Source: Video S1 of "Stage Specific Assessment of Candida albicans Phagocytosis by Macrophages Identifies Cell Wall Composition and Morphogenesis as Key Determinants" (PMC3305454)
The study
The authors film macrophages cultured with the fungus Candida albicans and use image analysis to ask how fungal viability, cell wall composition and cell shape bear on separate stages of phagocytosis, including macrophage migration and engulfment.

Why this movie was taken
It is a representative example of the standard assay with live C. albicans and J774.1 mouse macrophages. The caption does not name the strain; it is probably the wild-type control (CAI4+CIp10). Fungal cells were stained with FITC (green) before being added, three per macrophage, immediately before imaging. LysoTracker Red in the medium marks acidic organelles of the macrophages (red). The colours are overlaid on a grey transmitted-light image, in a single panel. Filmed at 37°C, one image per minute for 6 h; each image appears to be repeated about three times in the file. Scale bar 20 µm. The small printed clock is hard to read.

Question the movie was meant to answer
How do macrophages and live C. albicans behave when kept together for 6 h, and what becomes of each?

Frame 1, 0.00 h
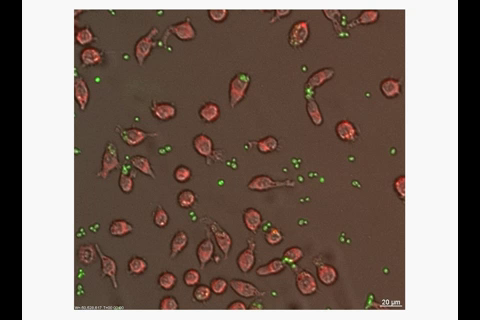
Two cell types with opposing strategies have just met: J774.1 macrophages, which hunt and digest particles, and *Candida albicans*, which can switch from yeast to invasive hyphae. Macrophages are known to recognise fungal wall mannans and β-glucans through surface receptors, crawl to the target, wrap it in actin-driven membrane and fuse the phagosome with acidic lysosomes. At 37°C *Candida* can germinate, even inside a phagosome, and may stretch or burst its host. The film asks which side prevails at each step: approach, engulfment, killing or escape. FITC marks the wall present at staining, so wall made later should be largely unlabelled and hyphae may show only in transmitted light.

The fungus is still yeast, as single round cells, mother-bud pairs and small clumps, with no filaments evident. Most lie free, but uptake may already be starting: several clumps are wedged between two or three macrophages, and a few macrophages have FITC signal within their outline, though one image cannot separate engulfed from attached yeast. LysoTracker signal in the macrophages shows acidic compartments are present. Some macrophages are rounded; others are elongated with ruffled or thin protrusions, one ending beside a yeast, which suggests exploration or migration that later frames must confirm.

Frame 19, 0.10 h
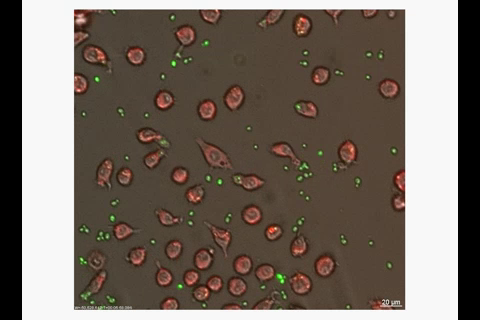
The macrophages are already capturing yeast within minutes, sometimes by competing for the same cells. Two macrophages reach toward one small clump, the second by pushing out a new process on the side opposite its original protrusion. The clump is briefly strung between them, then ends up in the tip of the second cell while the first draws back. This fits local actin assembly redirected toward the target, probably triggered by wall contact or chemical cues.

Elsewhere, a small macrophage draws in neighbouring yeast over about four minutes. Their FITC signal fades while LysoTracker stays intense at that spot, and free yeast nearby remain bright. Because acid quenches FITC, the likely explanation is engulfment and rapid phagosome acidification, though movement out of focus could contribute. Lost FITC therefore does not prove the yeast was killed or destroyed.

Many macrophages become rounder, some after FITC fades inside them. Free *Candida* remain yeast, without visible hyphae.

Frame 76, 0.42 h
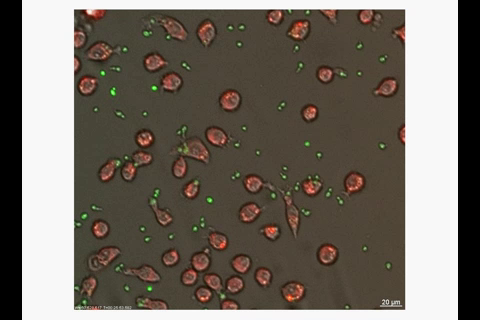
The macrophages now run through repeated cycles of search, capture and internalisation, and one cell can switch targets. An elongated macrophage pushes a long process to one of two neighbouring yeast and touches it by about 0.21 h. It holds fungal label at the tip, then withdraws the process and reorients toward another clump, where it is spread broadly at 0.42 h. That probably reflects front-rear polarity being rebuilt around new actin assembly.

Another macrophage pulls yeast to its edge at 0.26 h. By about 0.31 h the attached label is gone and the cell is rounding, so uptake probably takes only minutes. A third engulfs a bright clump; its FITC then weakens amid strong LysoTracker signal, strengthening the case for phagosome acidification, though not for killing.

Many macrophages stay round and capture nothing obvious, perhaps for lack of a nearby target. A few free yeast look elongated, with short, weakly labelled projections that could be buds or early germ tubes.

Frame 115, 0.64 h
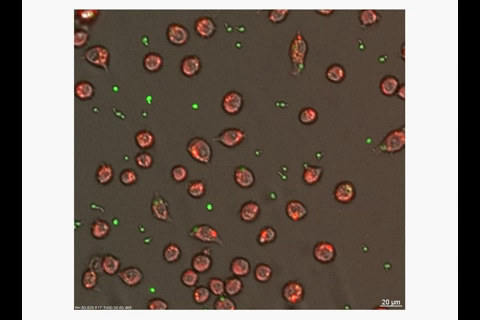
The macrophages are now clearing the field quickly, and free yeast are far fewer than at 0.42 h. The elongated macrophage that was spread over a clump draws it in and rounds by about 0.54 h. Another takes up yeast at its leading tip by about 0.54 h, then captures a clump on its flank by 0.60 h and rounds up. A third abandons a process on one side and engulfs a clump on the opposite side, so uptake does not exhaust the cell and polarity can be rebuilt within minutes.

Phagosome maturation seems less uniform than capture. One macrophage covers its yeast by 0.49 h, yet at 0.64 h FITC persists at that end while LysoTracker is strongest at the other, probably because few lysosomes have fused yet. In others the label fades or overlaps LysoTracker.

The surviving free *Candida* are changing too: several have lengthened, thin, weakly labelled projections, favouring early germ tubes over buds. The brightest yeast instead remain compact and drift, so they are unattached and perhaps non-growing.

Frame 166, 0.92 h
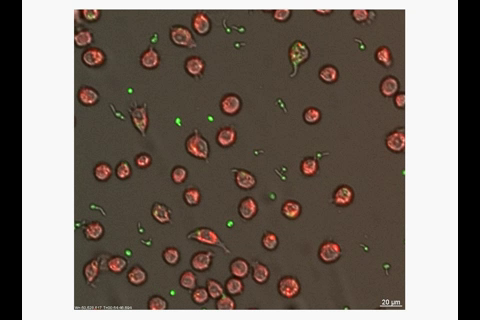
The free *Candida* are now clearly forming hyphae while the macrophages keep picking them off. Attached yeast have extended their projections by several micrometres in about 17 minutes, too thin and steady for buds. The tubes carry little FITC, as expected for wall made at the growing tip after staining. The brightest yeast drift together and stay compact, supporting the idea that they are unattached and not growing.

Germination does not yet prevent capture. One macrophage migrates to a germinating cell, touches its filament by 0.82 h and has covered it by 0.87 h, then spreads ruffled processes onward. Another seizes yeast at 0.73 h; a faint FITC spot is left near 0.79 h, none by 0.82 h, and the cell is rounding by 0.92 h, probably after rapid acidification. A third sends a thin process toward a clump at 0.92 h.

The macrophage whose FITC had persisted is now losing it as its LysoTracker signal rises, suggesting delayed rather than blocked maturation. In contrast, a large macrophage shows FITC spread across its body, perhaps from several less acidic phagosomes or released label.

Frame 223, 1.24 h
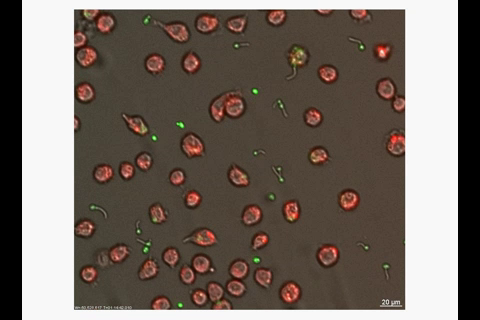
The macrophages are now taking hyphal *Candida*, and uptake is still quick once contact is made. One turned onto the adjacent germinating pair and covered it by 0.97 h; FITC remains inside it, so that cargo may be less acidified. Another entered the field around 1.03 h, spread over two germ tubes by 1.08 h, then rounded up, leaving a neighbouring filament free. Uncaptured hyphae are lengthening.

Loose yeast are harder to catch. A macrophage pursued a drifting bright yeast and squeezed around a resting neighbour, yet the yeast moved on. Two macrophages in turn reached for another clump, which stayed free. Probably the macrophages sense the yeast, but adhesion does not hold them.

Some macrophages may be under strain. The FITC-filled one has contracted to a ragged outline, while its persistent, evenly wide "tail" now looks more like a protruding hypha than a migratory process, although a retraction fibre is possible. Another has shrunk into a compact, LysoTracker-bright cell, possibly injured or detaching; neither death nor fungal escape is established.

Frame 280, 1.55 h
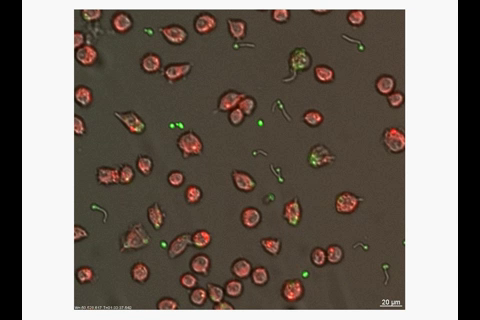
The macrophages are now engulfing growing hyphae, but some internalised fungi seem to be gaining ground. One macrophage stretches to a germinating cell by 1.39 h, then spreads over it and a neighbouring filament. By 1.50 h it is triangular, probably because its cargo is stiff. Another macrophage's FITC-containing body bears a lengthening, curved tail, probably a protruding hypha; a second macrophage covers its free end by 1.50 h.

The earlier FITC-filled macrophage has lost most LysoTracker signal while its tail persists, and another becomes ragged as FITC brightens and LysoTracker falls. Lost acidity would relieve FITC quenching, so phagosome damage, neutralisation or host-cell failure are plausible. Death is not established.

Two large round macrophages divide, one by 1.34 h beside a resting neighbour and one by 1.47 h, so some rounding is mitotic rather than post-capture. Both pairs of sisters stay in contact, so abscission is not yet shown. The compact LysoTracker-bright cell pushes out protrusions and leaves the field, making injury less likely. Reaches toward loose clumps still fail, while uncaptured hyphae lengthen.

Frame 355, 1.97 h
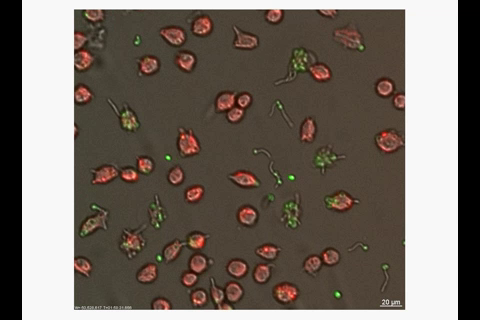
Macrophages with heavy loads of *Candida* are now failing, while lightly loaded neighbours keep hunting. One loses nearly all LysoTracker signal by 1.63 h and another by about 1.67 h, each over roughly ten minutes, as many FITC-bright yeast reappear inside. This fits collapse of phagosome and lysosome acidity that relieves FITC quenching, so the hidden yeast had not been digested. A pale balloon appears beside each at 1.60 and 1.71 h, when most of the signal has gone, suggesting that membrane rupture completes the failure rather than starts it. Filaments then project from these ragged bodies. The first FITC-filled macrophage also has a balloon. Death is now likely, though no viability dye confirms it. In other macrophages hyphal expansion alone can rupture and alkalinise the phagosome (PMC6134096); programmed lysis could contribute.

The triangular macrophage contracts and bristles with stiff projections by 1.83 h but keeps LysoTracker signal, so hyphae may deform a host before acidity is lost.

Capture continues: one macrophage covers a germinating cell by 1.63 h, another stretches along a long hypha by 1.83 h, and a third reaches a curved hypha by 1.91 h. Loose yeast can be caught after all: a clump is seized at 1.63 h, and its FITC dims within minutes.

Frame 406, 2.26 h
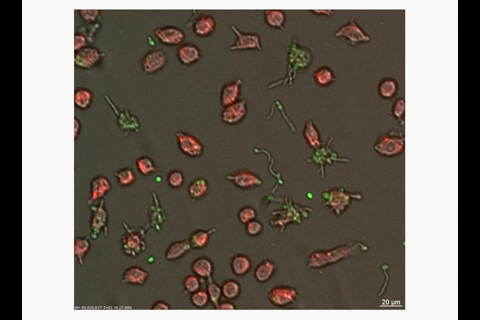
Surviving macrophages are now hunting fungi that have outgrown other hosts. One LysoTracker-positive macrophage crawls to a ragged, FITC-bright carcass by 2.07 h and spreads over its edge by 2.12 h. Another stretches onto a neighbouring hyphal cluster. Exposed fungal wall, dying-cell signals or both could be the attractant.

Acidity is also failing elsewhere. A compact macrophage rich in LysoTracker signal shows FITC spots by 2.07 h as that signal falls, with no nearby capture seen, so quenched yeast are probably re-emerging. A heavily loaded neighbour loses more LysoTracker signal while yeast and hyphae jut from its edge. The bristling macrophage still keeps its signal.

Both earlier divisions now reverse. The sisters of 1.34 h become one body within about a minute near 2.10 h. Those of 1.47 h do so at 2.24 h, just after one sister spreads onto a hypha, and the joined cell stretches along it. Each pair had stayed in contact for about 46 minutes. With *Candida* in this cell line, failed divisions reverse after a mean of 45 minutes (PMC3430961), so an uncut bridge that reopened is likely; there hyphae spanned both sisters, which is not resolved here. A third round macrophage divides at 2.15 h.

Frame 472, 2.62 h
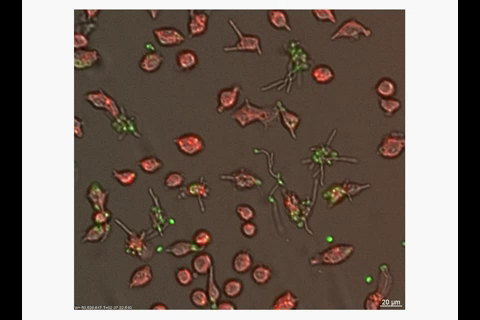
The surviving macrophages are using hyphae as routes to outgrown fungi. One round macrophage touches the tip of a hypha projecting from a carcass at about 2.56 h, then stretches along it to the FITC-bright yeast by 2.62 h. Another leaves its carcass by 2.38 h without clearing it, meets one of two joined germ tubes at 2.44 h and wraps it by 2.56 h, as a second macrophage spreads onto the same fungal pair. Sequential receptor binding and actin assembly along the wall probably drive this zippering.

The rejoined sister pair covers its hypha by about 2.38 h, contracts and stays one body, so the merger is not overlap, and the merged cell can still engulf.

Elsewhere, a rounded FITC-containing macrophage bristles with hyphae between 2.32 and 2.44 h, yet keeps LysoTracker signal, so outgrowth can precede loss of acidity. A hypha-filled macrophage with one long projection instead loses about half its signal between 2.32 and 2.60 h with no balloon yet, so acidity can drain slowly. The first carcass's balloon disappears by 2.50 h, consistent with final lysis, while the long-bristling macrophage shows a pale bleb at 2.62 h, probably signalling membrane failure.

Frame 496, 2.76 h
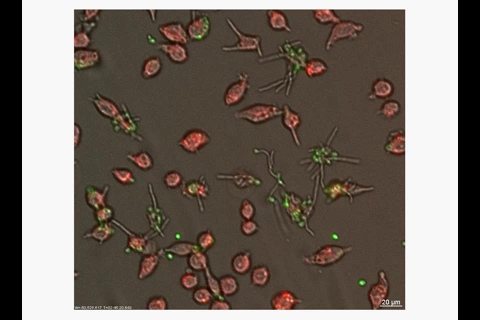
Host failure and fungal capture are still running in parallel. The hypha-filled macrophage whose LysoTracker signal had been draining now probably lyses: a pale balloon swells from it at 2.66 h, enlarges and thins to a faint outline by 2.76 h, and the remains keep little signal. Acidity was therefore mostly lost before the membrane gave way. The other blebbing macrophage holds both its bleb and much of its LysoTracker signal, so membrane failure can also come first. Loss can be abrupt: one macrophage drops more than half its signal within a minute near 2.67 h as a row of FITC spots appears along its edge, with no matching capture seen, again fitting yeast unmasked by rising phagosome pH. The hunter that settled on a carcass loses most of its signal between 2.67 and 2.71 h in the same way.

Healthier macrophages keep working. One draws its body onto a carcass, bringing LysoTracker signal among the hyphae, and a round neighbour migrates to another carcass by 2.76 h. The macrophage stretched along a hypha shortens around it by about 2.71 h, and the labelled end loses FITC, probably through acidification.

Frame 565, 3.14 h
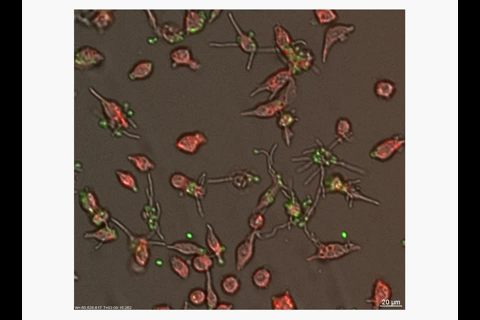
The macrophages are converging on hyphae-filled remains while heavily infected hosts continue to fail. The slowly blebbing macrophage loses most of its LysoTracker signal between 2.76 and 2.82 h as its balloon enlarges, so gradual membrane failure ends in abrupt loss of acidity. A neighbour touches the remains by 3.01 h and spreads over them by 3.08 h, while the dead host's balloon ends up against its far side. LysoTracker then overlaps FITC-labelled yeast, probably as its lysosomes gather around the new cargo.

Recruitment is also collective. Three macrophages reach the large hyphal carcass and cover most of its exposed filaments. The sisters of the 2.15 h division reach a hypha together by 2.95 h, and a third macrophage joins their line; at 3.14 h the sisters still have separate outlines, so this division has not reversed. A small macrophage migrates about 45 µm to a hyphal tip in roughly 20 minutes, favouring directed movement over chance contact, although the cue is unknown.

The fungus is not contained: uncovered hyphae lengthen, one reaching a macrophage. Two more macrophages show brighter FITC spots as LysoTracker signal weakens, suggesting further phagosomes are losing acidity.

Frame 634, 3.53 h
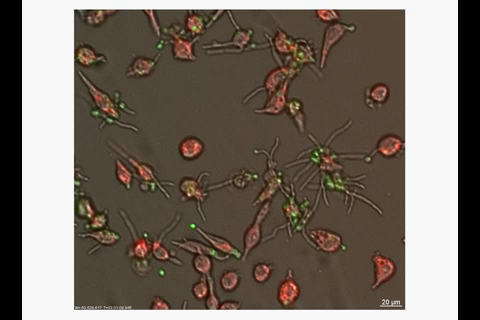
Macrophages are now hauling fungus as well as crawling to it. The macrophage that a lengthening hypha had reached sends a thin process down the filament from 3.25 h. Between 3.25 and 3.40 h the FITC-labelled yeast cluster travels about 37 µm to it, while its body moves only a few micrometres and a hypha comes to project from its far side. The cluster then stays put. Actomyosin contraction on a bound wall probably supplies the force; macrophages are known to need actin and myosin II to fold hyphae (PMC8053999). The small macrophage that had migrated to another hyphal tip leaves it after 3.40 h and is on the carcass by 3.53 h, bringing LysoTracker signal among the yeast.

Hosts still fail: the bristling macrophage beside that carcass loses nearly all LysoTracker signal while its FITC remains and its hyphae lengthen. Elsewhere the newcomer feeding on the lysed host's remains stays rich in LysoTracker signal. The pale balloon beside it is the dead host's, so it does not report damage to the newcomer.

An elongated macrophage swings its process to a loose bright yeast, reaching it by 3.53 h without visible uptake.

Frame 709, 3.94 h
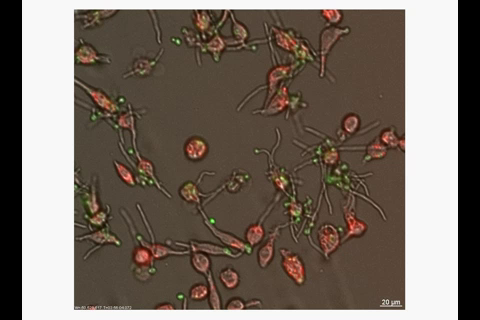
Both arms of the contest continue: distant macrophages home in on outgrown hyphae while loaded hosts fail. The triangular macrophage stays put until about 3.73 h, then sends a ruffled process toward the large carcass. Its body follows, covering most of its roughly 40 µm in the last 12 minutes, as if it first polarised toward a cue and then migrated. A small round macrophage elongates onto a hypha by 3.88 h, and another reaches a hyphal tip. The macrophage already on the carcass rounds up and gains FITC spots as exposed label beside it declines, favouring uptake.

One round macrophage, with a hypha partly inside it, divides by 3.82 h; the sisters stay touching.

One hypha-bearing host swells a pale balloon by 3.81 h that is gone at 3.94 h, yet it keeps LysoTracker signal, so a bleb may be drawn back rather than end in lysis. Another host loses about half its LysoTracker signal by 3.7 h, is pale at 3.88 h and is a haloed ghost at 3.94 h. Its acidity thus drained over some 20 minutes, and final lysis took only a few.

The bright loose yeast remains uningested beside its macrophage's process, so contact alone does not ensure engulfment.

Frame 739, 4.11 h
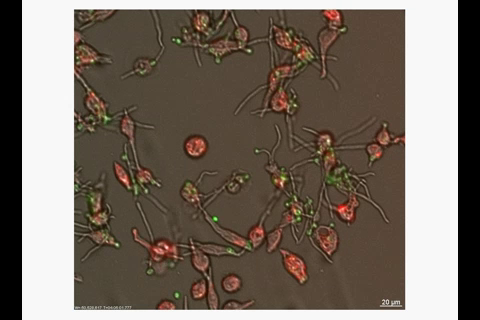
Macrophages are still gathering on hyphae and reworking cargo, with less new host failure than before. The LysoTracker-rich macrophage beside the pale balloon meets its elongated neighbour by 4.00 h. The pair becomes one bright mass (overlap or fusion), which sends a process over the nearby FITC-labelled yeast. The yeast's label is gone by 4.03 h and LysoTracker fills the process tip, suggesting fast uptake and acidification. The mass thus works normally beside a dead host's balloon, so feeding on a lysed cell's remains does not quickly disable a macrophage.

A round macrophage migrates about 25 µm, reaching the large carcass by 4.11 h, and another stretches a process into a hyphal cluster. An elongated macrophage retreats from its neighbour as a cluster of yeast shifts with it, probably by traction on bound wall. The neighbour lengthens along its own hypha.

The ghost host loses its pale halo, leaving a shrunken, hypha-bearing remnant, consistent with completed lysis. The bright loose yeast remains uningested.

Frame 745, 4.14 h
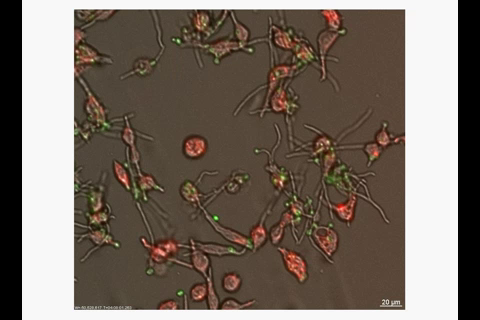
Macrophages are using hyphae as tracks while shifting the fungal network they grip. Over two minutes by the clock, the long macrophage sends a process about 20 µm down its hypha, and a bulge forms partway along it as cytoplasm follows. Roughly 8 µm of that advance is not crawling: the hypha, its crossing filaments, the nearby FITC-labelled yeast and the macrophage at their base slide the same way, while the adjacent spindle-shaped macrophage stays put. That rules out stage drift and suggests a pull through bound wall, probably actomyosin-driven, although which macrophage is pulling is unclear.

The LysoTracker-rich mass shortens the process that took up the yeast by about 12 µm, probably retrieving cargo toward its body. Elsewhere, a round macrophage lengthens on its hypha, and another seems to extend into a hyphal cluster.

No further host visibly lyses. The bright loose yeast stays uningested, while a second loose yeast drifts, so is probably unattached.

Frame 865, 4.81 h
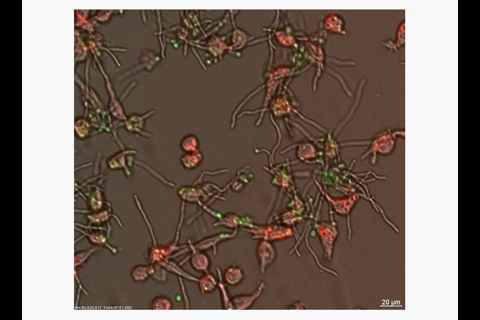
Surviving macrophages keep dividing and migrating while *Candida* still disables some hosts. The isolated round macrophage holds its shape until about 4.40 h, then forms two touching daughters by 4.43 h that have not separated by 4.81 h. The large LysoTracker-rich macrophage polarises by 4.26 h, reaches a round neighbour beside FITC-labelled yeast, then stretches along the hyphal bridge. That neighbour is pale by 4.59 h, probably from losing acidity, although transfer of acidic contents cannot be excluded. The long macrophage on the same hypha also loses LysoTracker signal from about 4.37 h as FITC spots spread and it rounds, fitting yeast unmasked by rising phagosome pH.

The hyphal network near the spindle-shaped macrophage shifts roughly 25 µm away after 4.70 h, leaving that macrophage compact around FITC-labelled yeast; perhaps a tether gave way under opposing pulls. Elsewhere, the sisters of the 3.82 h division, one carrying a hypha, draw back into one rounded body near 4.5 h, about 40 minutes after dividing, so another division probably failed. In the upper cluster, a host's outline and LysoTracker signal vanish by 4.81 h, leaving tangled hyphae, consistent with lysis or departure.

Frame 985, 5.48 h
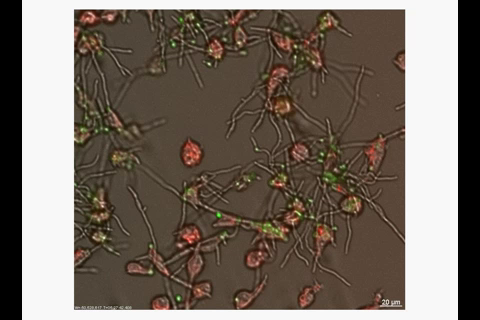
Further macrophages are losing acidity, while mobile survivors still reach newly exposed hyphae. The LysoTracker-rich macrophage stretched on the hyphal bridge fills with FITC spots as its LysoTracker signal falls, to about a third by 5.48 h. Some spots may be the adjacent yeast taken up around 4.92 h, but the broad brightening from 5.20 h fits unmasking by rising phagosome pH. The triangular macrophage by the large carcass rounds up between 5.04 and 5.26 h with the same exchange of signals, and another near the top gains FITC and projecting hyphae.

Below the bridge, a pale host's body disappears by 5.15 h, leaving hyphae and a faint balloon, consistent with lysis. A free round macrophage elongates by 5.26 h, then reaches these remains by 5.37 h, perhaps following exposed wall or dying-cell signals.

The paired daughters become one body at about 5.20 h, roughly 47 minutes after the furrow formed. Incomplete cytokinesis followed by furrow regression is likely, because this repeats earlier pairs and matches the published delay with *Candida* (PMC3430961); no spanning hypha is resolved, and fusion after abscission remains possible.

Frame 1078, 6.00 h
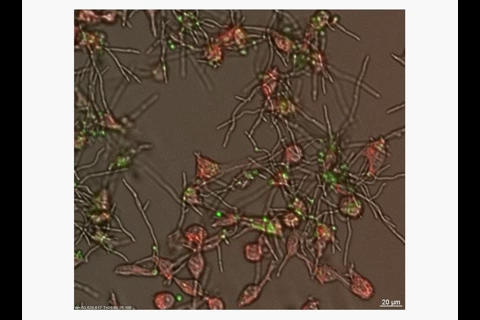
After six hours neither side has won: surviving macrophages still hunt, but *Candida* persists as a hyphal network among failing hosts. The isolated, LysoTracker-rich macrophage formed when two sisters rejoined polarises toward the nearest hypha and touches it by 5.83 h. By 5.92 h it has a process about 30 µm along it, far faster than its body moves, probably through actin assembly along bound wall. A failed division therefore does not stop it hunting. FITC spots appear in its body by 6.00 h, perhaps fresh cargo.

Newcomers also respond: one migrates about 35 µm from open ground and lies spindle-shaped among hyphae by 6.00 h, while two others settle along another filament. Near the top, separate macrophages join into one LysoTracker-rich mass (contact, overlap or fusion).

Failure continues: a hypha-bearing host flattens and loses LysoTracker signal as FITC brightens, and the macrophage on the bridge stays FITC-bright. Two bright, compact yeast remain free and ungerminated, probably non-growing. Capture is therefore efficient, but killing is not shown, and growth of engulfed fungus probably decides many hosts' fate.

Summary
J774.1 macrophages find and wrap *Candida*, then enclose it in acidifying compartments, while the fungus turns into hyphae that can outgrow its host. At 0.00 h the fungi are yeast. Capture begins within minutes, and free yeast are already scarce by 0.64 h. FITC often fades after uptake, probably quenched by acid rather than digested. Free cells carry clear germ tubes by 0.92 h, their new wall largely unlabelled, yet macrophages still engulf them.

From about 1.6 h, heavily loaded macrophages lose LysoTracker signal as FITC-bright yeast reappear and hyphae project, so many engulfed fungi had evidently survived. Pale balloons then mark probable lysis (1.60-1.71, 2.66-2.82 and 3.94 h). Lightly loaded macrophages migrate to the exposed hyphae, stretch along them and pull on them. Five macrophages are seen to divide, and in four the sisters become one body again. By 6.00 h a branching, crossing hyphal network fills much of the field. Many macrophages still keep acidic compartments and move, but others are shrunken, pale or pierced.

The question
The movie answers this partly. Macrophage behaviour is clear: they capture most yeast within the first hour (0.00-0.64 h), engulf germinating cells (0.82-1.63 h), and later converge on hyphae and remains (2.07-6.00 h). *Candida* survives as a population: germ tubes at 1.24 h become protruding hyphae at 2.62 h and a network at 4.11 and 6.00 h. Some macrophages fail, most clearly at 1.63-1.97, 2.76 and 3.94 h, while others remain active at 6.00 h. Fungal killing, host death and its cause are not resolved, because there is no viability marker. One strain in one field also cannot show how viability, wall composition or shape affects each stage.

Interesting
1. *Divisions reverse on a near-fixed delay.* Sisters formed at 1.34, 1.47, 3.82 and 4.43 h stay touching and become one body at 2.10, 2.24, about 4.5 and 5.20 h, some 40 to 47 minutes later; a fifth pair (2.15 h) stays separate past 3.14 h. In this cell line with live *Candida*, 36% of divisions failed and reversed after a mean of 45 minutes, against 0.9% without it, with hyphae spanning both sisters (PMC3430961). Confidence is high that bodies rejoin, low for the cause, since no spanning hypha is resolved here. Test with nuclear, membrane and midbody reporters, with and without yeast-locked *Candida*.

2. *Acidity, outgrowth and rupture come apart.* Some hosts bristle with hyphae while keeping LysoTracker signal (1.83, 2.44 h). Others lose it before any balloon, over about 20 minutes (2.32-2.64 h) or largely within one (2.67 h); one bleb precedes the loss (2.62-2.82 h). Hyphal expansion can itself rupture and alkalinise phagosomes, with little need for candidalysin (PMC6134096), although candidalysin also drives macrophage lysis (PMC6189146). Confidence in the signal exchange is high, in its cause low. Test with a ratiometric pH dye, galectin-3 reporter and death dye together.

3. *Macrophages pull the hyphal network.* A yeast cluster travels about 37 µm to a macrophage that barely moves (3.25-3.40 h), and connected filaments slide past a stationary neighbour (4.14 h). Pulling could gather targets too long to engulf, alongside the known actin- and myosin-dependent folding of hyphae (PMC8053999). Confidence is moderate: hyphal growth or released tension could also push. Test with traction-force microscopy and myosin II inhibition.

